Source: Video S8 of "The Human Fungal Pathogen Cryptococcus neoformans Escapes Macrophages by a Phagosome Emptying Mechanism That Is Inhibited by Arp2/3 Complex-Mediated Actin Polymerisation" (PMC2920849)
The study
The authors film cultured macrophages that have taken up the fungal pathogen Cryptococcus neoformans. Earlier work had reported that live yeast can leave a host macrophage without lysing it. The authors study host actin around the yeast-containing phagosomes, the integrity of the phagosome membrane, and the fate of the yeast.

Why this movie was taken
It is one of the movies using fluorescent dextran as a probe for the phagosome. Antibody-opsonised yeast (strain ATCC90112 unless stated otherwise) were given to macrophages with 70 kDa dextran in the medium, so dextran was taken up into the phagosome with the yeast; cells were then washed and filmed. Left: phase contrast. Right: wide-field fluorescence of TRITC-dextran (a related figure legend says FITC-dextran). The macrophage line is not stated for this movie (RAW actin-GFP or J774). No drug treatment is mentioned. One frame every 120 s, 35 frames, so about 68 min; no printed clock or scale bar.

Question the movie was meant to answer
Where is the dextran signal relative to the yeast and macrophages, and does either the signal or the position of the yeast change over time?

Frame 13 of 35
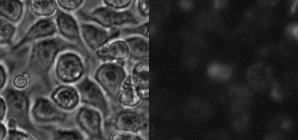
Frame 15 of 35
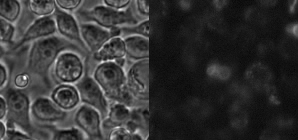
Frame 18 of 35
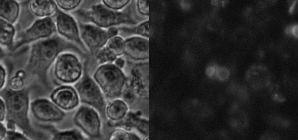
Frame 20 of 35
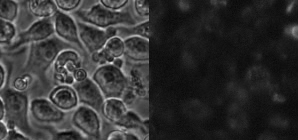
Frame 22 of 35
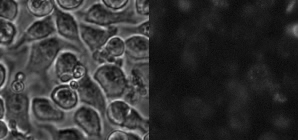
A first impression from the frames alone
Both dextran compartments empty within one interval, with no visible leak beforehand. Frames: the two compartments are compact and fairly sharp in 16-18 and both are gone in 19, when the host is already a crescent. Dextran near the field's edge and the puncta in the polygonal macrophage remain. Known: 70 kDa dextran stays in a sealed phagosome, and other work describes cryptococcal phagosomes leaking into the cytosol. Inference: either this phagosome opened directly to the medium while still sealed from the cytosol, or a cytosolic leak and expulsion both fell inside two minutes. Loss of both together suggests a shared or connected compartment, or one host-wide trigger.

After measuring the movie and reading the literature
Yeast-filled compartment empties out of the cell at once
In one filmed macrophage, dye in a yeast-filled compartment vanished between two frames as the yeast emerged, with no dye detected in the rest of that cell before or after; the source paper already reports this same event as phagosome emptying.

Not testable here: membrane continuity, cytosolic damage, events faster than the frame gap, and repetition. The account rests on one expulsion in one macrophage.

That macrophage carried several cryptococci in a dextran-filled compartment with two lobes. The dye held steady for 18 frames, then both lobes fell to background in one interval (left 87.9 to 19.4, right 59.7 to 19.7), leaving about 3% of the integrated signal, while dextran in another cell and at the field edge did not change. Bleaching, drift, focus and splicing do not explain it. The yeast were then exposed in one cavity and moved out, and the host re-rounded.

Was there a leak into the cytosol first? None was seen in frames 15-18; a leak of 10% should have shown, one below about 5% would not. The cytoplasm also read background afterwards. That second point is weaker than it looks. In Video S9, where one phagosome is permeabilised without expulsion, dextran fades over three frames and the surroundings brighten, yet the surrounding ring is back to its earlier level within about three frames, and only one of three cytosolic spots stays raised. The S9 signal was also saturated beforehand. The better argument is that S9 passes through intermediate states and S8 does not. Direct opening to the medium fits best (about 75%); leak and expulsion inside one gap, probably 162 s by the printed stamps, remains possible (about 15%).

Why did both lobes empty together? Video S7 and Fig. S6B show the same field earlier. A single ring elongates into two lobes (axis ratio 1.04 to 1.38) with no jump in total dextran. One connected phagosome is the likely reason; this is inferred, since a partition could not be resolved and the lobes differ in brightness. Single giant cryptococcal phagosomes are known (PMC2535564).

The source paper reports this event: sudden and complete dextran loss on expulsion, citing this movie, with membrane fusion inferred, and it prints the same frames as Fig. S6C. Figures 3 and S4 follow expulsion by actin only. What is left as new is a cytosolic limit and a lobe history for one example. The first reader's observation is right; direct opening and a shared compartment are favoured over its alternatives, without proof. I score it low.

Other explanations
1. Cytosolic leak then expulsion, both inside the 120-162 s gap (about 15%). For: S9 shows leaked dextran can drop to pre-levels in most places within about 3 frames. Against: S9 intermediate states span frames 9-10, while S8 has none and reads background in frame 19. A leak under 5% is not excluded at any probability.
2. Host membrane rupture (about 5%). Against: the host re-rounds and keeps contrast to frame 35; not tested with a dye.
3. Two separate phagosomes under one host-wide trigger (about 20%; compatible with direct opening). For: stable brightness difference between lobes. Against: single-ring history and common cavity.
4. Artefact: bleaching, focus, splice, display (under 2%). Other dextran is unchanged across 18-19.

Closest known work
Nearest: PMC2920849 (opened; source): same event, same conclusion. Left as new: only a cytosolic limit of about 5-10% and the bilobed history, for one event.
PMC2535564 (opened): cryptococcal phagosomes fuse into single giant phagosomes, and extrusion occurs; supports a shared compartment; no dextran in passages read.
PMC1988836 (opened): spacious phagosomes with several yeast, extrusion of many yeast, later vacuole; no dextran passage found.
PMC5900056 (opened): cryptococci leave Dictyostelium by phagosome-plasma membrane fusion and a vomocytosis-like route; different host.
PMC6021110 and PMC11050866 (opened): permeabilisation by LysoTracker loss, and non-lytic exocytosis rates; no dextran trace at expulsion in passages read.
Tucker and Casadevall 2002 (leaky phagosomes) seen only as a citation.

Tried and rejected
Pre-expulsion cytosolic rise: none in 15-18; the bump in 7-9 tracks defocus. Extracellular plume: none; annuli near the host fell by 0.5-1.6 counts, consistent with lost halo. Splice, drift, focus, bleaching: rejected. A faint patch near x=83, y=68 in frames 19-21 was not identified; it could be dextran or a neighbour's spot. First S9 tracking followed the wrong spot, replaced in checks. My first claim that leaked dextran must stay visible in the cytosol was withdrawn after a check. A second dextran object joining in S7: no jump in integral; S7 is compressed and drifts in focus.

